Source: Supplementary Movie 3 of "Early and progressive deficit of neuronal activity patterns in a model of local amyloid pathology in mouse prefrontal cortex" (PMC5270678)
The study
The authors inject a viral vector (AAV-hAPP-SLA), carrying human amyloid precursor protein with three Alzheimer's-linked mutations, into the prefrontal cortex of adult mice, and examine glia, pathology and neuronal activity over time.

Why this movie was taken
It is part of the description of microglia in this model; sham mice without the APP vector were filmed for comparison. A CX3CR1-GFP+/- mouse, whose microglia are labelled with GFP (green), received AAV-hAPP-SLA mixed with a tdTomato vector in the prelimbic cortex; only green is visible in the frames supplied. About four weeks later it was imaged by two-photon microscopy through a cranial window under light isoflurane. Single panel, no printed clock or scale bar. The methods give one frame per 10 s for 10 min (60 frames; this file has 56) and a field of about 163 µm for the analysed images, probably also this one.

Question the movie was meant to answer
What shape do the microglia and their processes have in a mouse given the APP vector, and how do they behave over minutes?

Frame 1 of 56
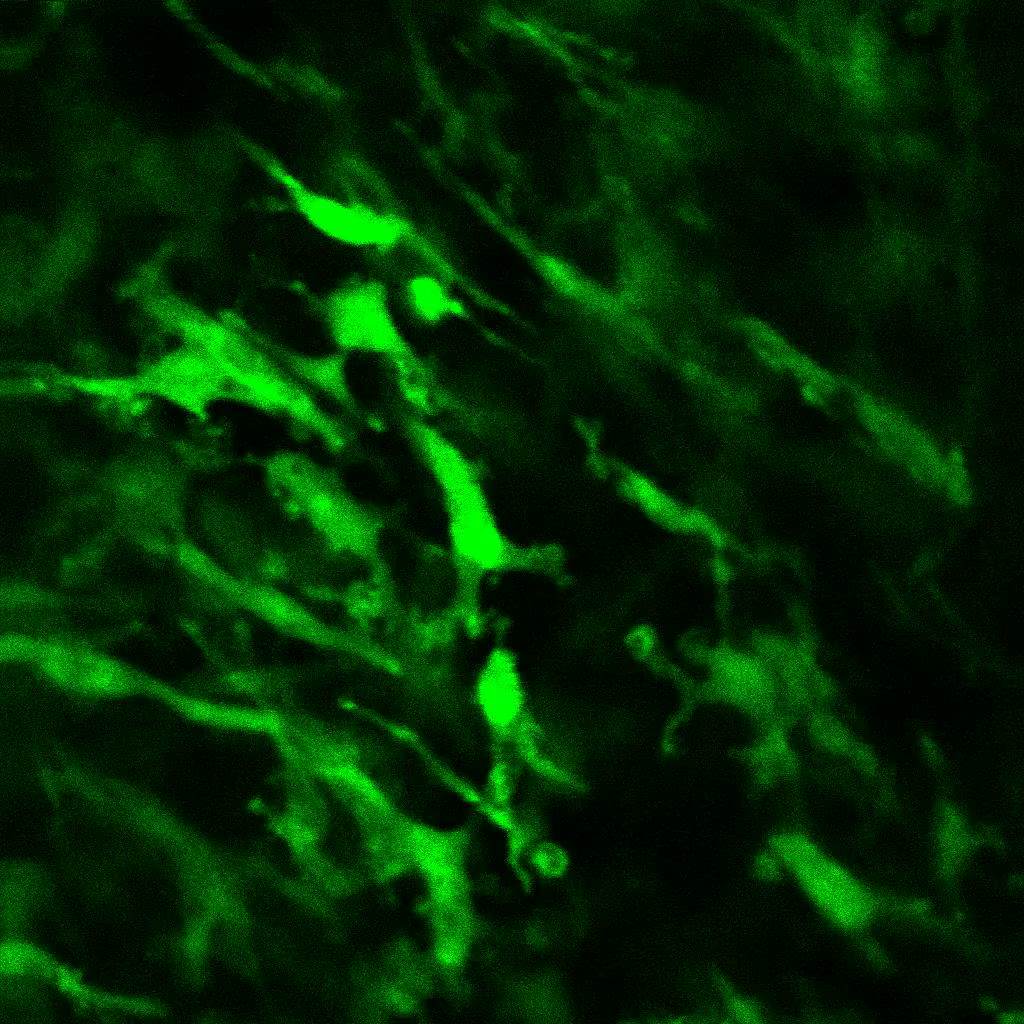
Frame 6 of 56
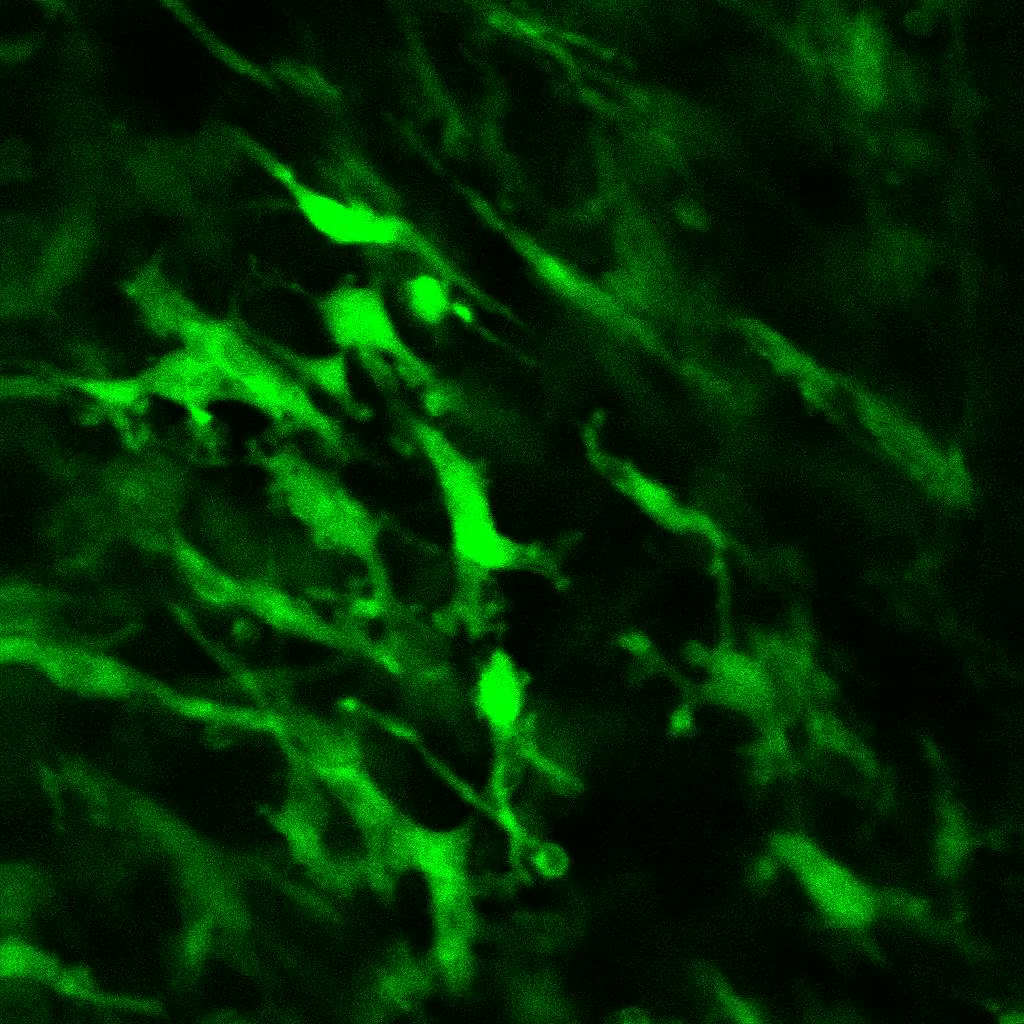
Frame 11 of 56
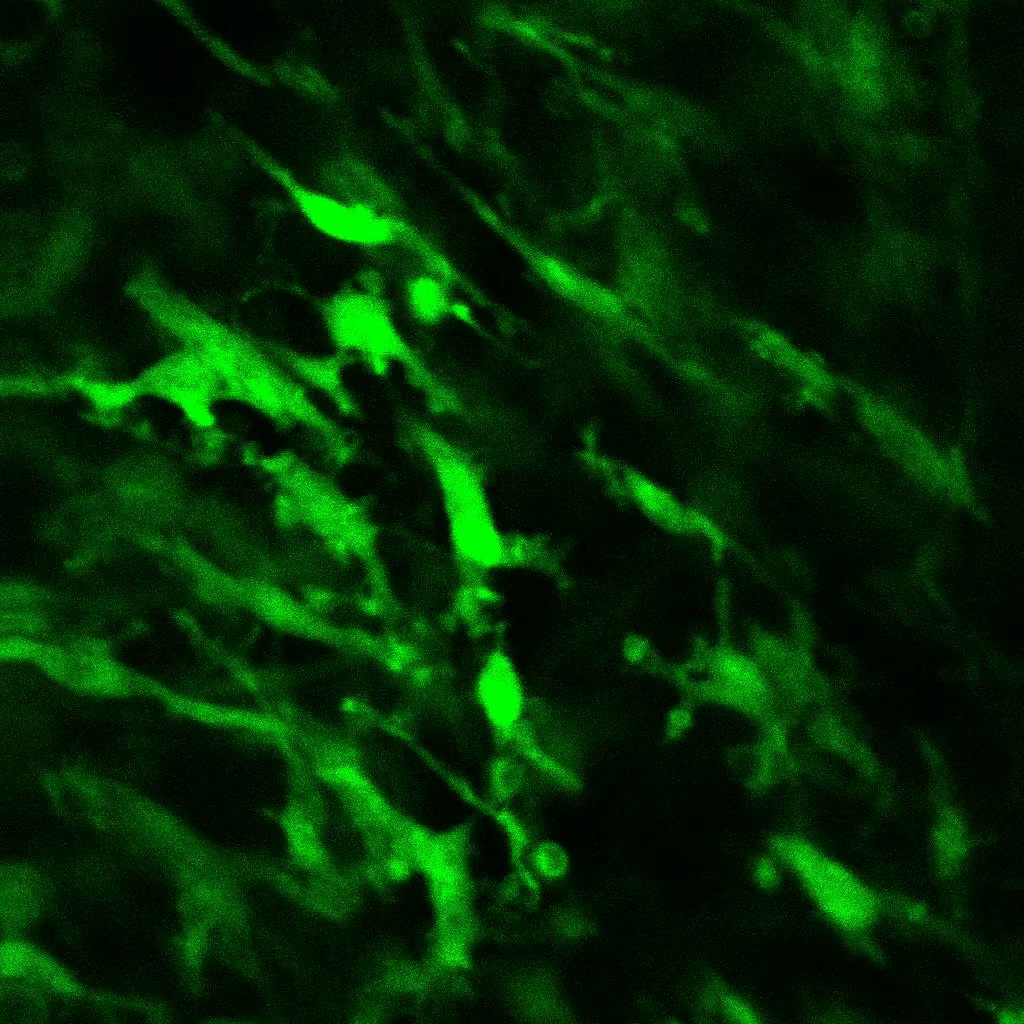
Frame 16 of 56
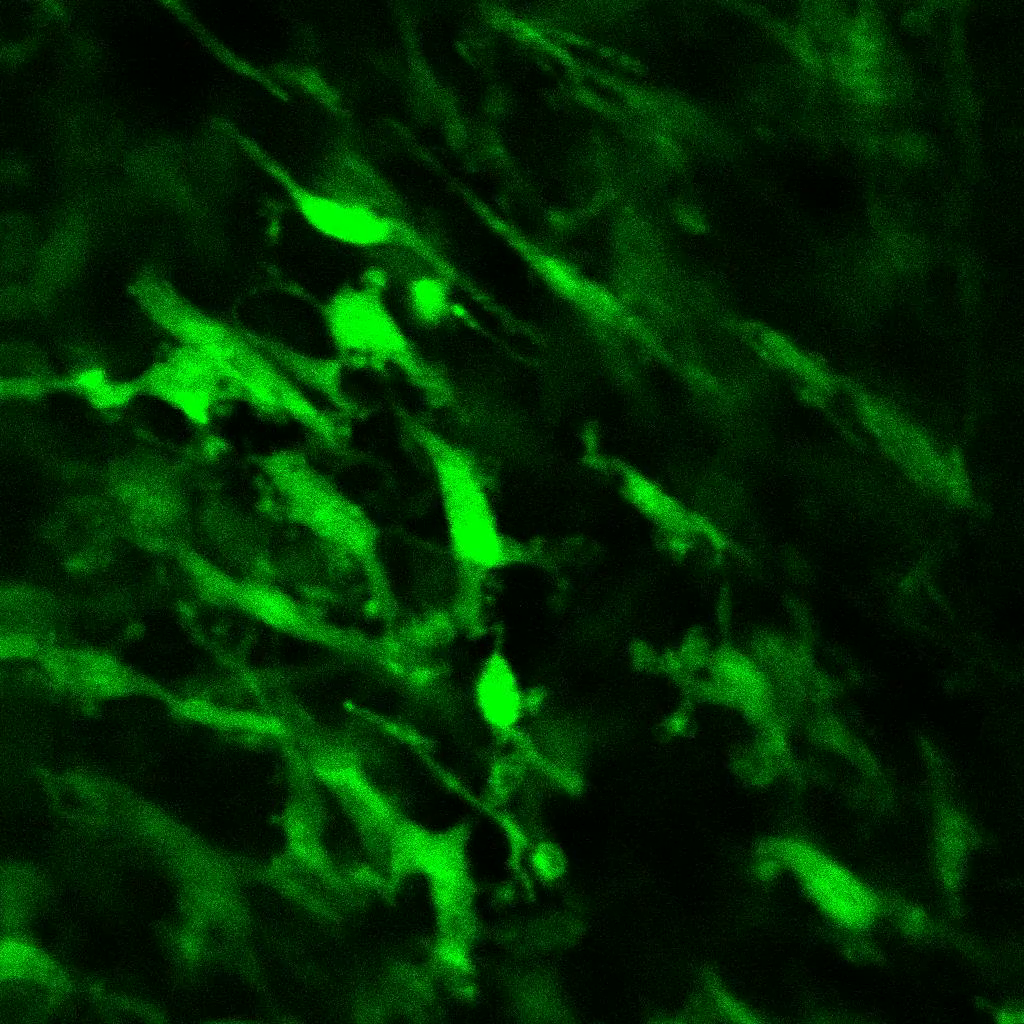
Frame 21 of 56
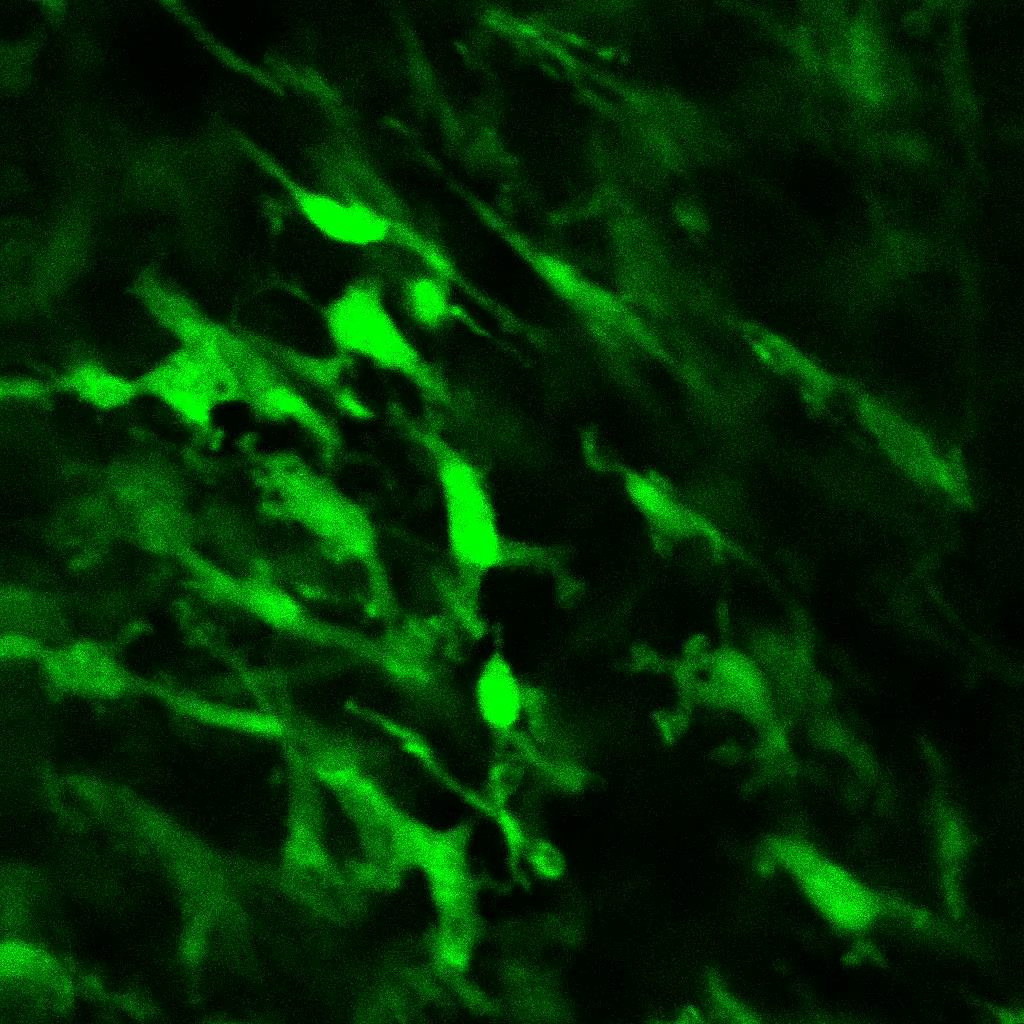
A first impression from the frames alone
A ring about 5 µm across persists while the tips around it turn over in tens of seconds. The frames show the ring at the same junction from first to last, although its centre sometimes fills. Nearby tips open and close rings within 10-50 s. GFP is cytosolic, so a dark centre means GFP-free content or a cup seen in section. Inference: a long-lived vacuole, held cargo, a stalled cup, or a process wrapped around an unlabelled profile such as a swollen neurite. The flickering centre could be slight axial movement or real opening and closing. A stable ring among unstable ones suggests two classes of hollow structure.

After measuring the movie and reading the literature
A lasting microglial knob, only sometimes a ring
In one mouse given the mutant APP vector, one rounded microglial knob about 5 µm wide stayed in place for all 56 frames (about nine minutes) but showed a dark centre with a brighter rim on every side in only 15 of them, at the start and the end, so it is a lasting bulb with an intermittent hollow whose contents and cause were not tested.

Three tests that would decide this, a z-stack, a lysosome or amyloid dye and the red neurite channel, cannot be run on this file. What follows concerns one knob in one movie.

The microglia are thick and rounded, as the authors say. Beside one thick process sits a knob about 5.3 µm across, present in 56 of 56 frames and almost still while thin tips beside it change. The first reader called it a ring that lasts throughout. The pixels say less. A rim brighter than the centre on all four sides exists in 15 of 56 frames, 1-8 and most of 49-56. In between, the side away from the process often has no rim: there the centre is as bright as the rim or brighter in 34 of 56 frames. My own first measure, a dim centre in 47 of 56, was helped by the bright edge facing the process. The hollow is still real when present, since a plain bead in the same movie never shows it in any half (0 of 56).

I infer a bulb with a small GFP-poor pocket, such as a phagosome, vacuole or nearly closed cup. A simulated ball with a lumen of about 1.5 µm resembles the clearest frames, and an upright tube does not. A loop at the tip or an open cup is not excluded.

Why the ring fades is unresolved. The far edge shrinks from 2.54 to 2.07 µm and the far rim dims from 118 to 86 by frames 22-29, as a small focus shift would give; in frames 35-41 the centre is brighter than at either end while the rim is not dim, which focus alone explains less well. Other hollows do not follow it, and the field gives no clear focus signal.

Two classes of hollow are not supported. Lifetimes form a continuum, and nearby ones last about 30 to 270 s rather than 10 to 50 s, though the detector also counts gaps. The sham movie has rings too: one beside a soma lasts 56 of 56 frames, and a small one forms and dissolves on a branch. Nothing here ties the knob to amyloid.

In the passages, Figures 2 and 3 and supplement that I read, the paper does not mention it. PMC7250868 already describes microglial cups averaging 5.6-8.5 min, phagosomes in processes and changing club-like endings. What is left as new is one example in an APP-vector mouse, so I score it low.

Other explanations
1. Curled or looped tip, or bulb with a dimple, with no enclosed volume: about 20%. For: a neck joins it to the thin process from about frame 48 and it then looks like a loop; a small sham ring also forms and dissolves on a branch. Against: same round outline throughout.
2. Open cup: about 15%. For: a cup sectioned about 1 µm below centre gives 0.71-0.76; cups last minutes (PMC7250868). Against: no closure or retraction in 56 frames.
3. Process wrapped around an unlabelled neurite: about 8%. For: wrapping of swollen axons is known (PMC4916329). Against: an upright collar should have a core/rim of 0.13 or less, while the target is never below 0.65. A tilted wrap is not excluded.
4. Solid knob whose bright process-side edge only looks like a ring: about 7%. For: 34/56 frames have no far-side rim. Against: 15/56 have a rim in all four quadrants, repeated over consecutive frames.
The cause of fading is a separate question: focus shift is likely for frames 22-29 and possible for the rest.

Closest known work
PMC7250868 (opened), nearest: two-photon CX3CR1-GFP microglia in spinal cord slices after nerve injury. Same: cups on processes lasting on average 8.5 min (activated) or 5.6 min (control); phagosomes in processes and somata; club-like endings, forming and dissolving, of unknown significance in control-side microglia. Differs: slice, nerve injury, volume imaging, no amyloid. Left as new: only that one stationary knob in an APP-vector mouse showed a complete rim intermittently.
PMC4916329 (opened): processes wrap swollen axons in cortical slices; differs in having the axon labelled and stimulated.
PMC3620049 (opened): impaired motility and phagocytosis of microglia in amyloid mice; the passages read measure beads and lesion responses, not hollows.
PMC4553390 and PMC9674339: abstracts only, zebrafish engulfment.

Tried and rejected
My first claim that the centre is dim in 47/56 frames: split by side, it rests partly on the bright process-side edge, so I now use 15/56. My first claim that the annulus held steady and the knob did not shrink while the centre filled: the far-side edge radius was 2.23 µm in frames 35-41 against 2.54 at the start, though similar to 2.31 at the end. Automatic hole detector as a test of two classes: counts gaps and mostly misses the target. Focus index of other regions: nearly flat, weak correlations of both signs. Frame-similarity blocks: field changes steadily with no return, confounded by motility. Other hollows as focus reporters: one uncorrelated (rho -0.01), one anticorrelated (-0.59 smoothed; -0.22, p 0.10 for frame-to-frame change), so no common signal. Knob search as an APP-versus-sham comparison: branch forks dominate the sham hits, so the counts are not usable as a comparison.

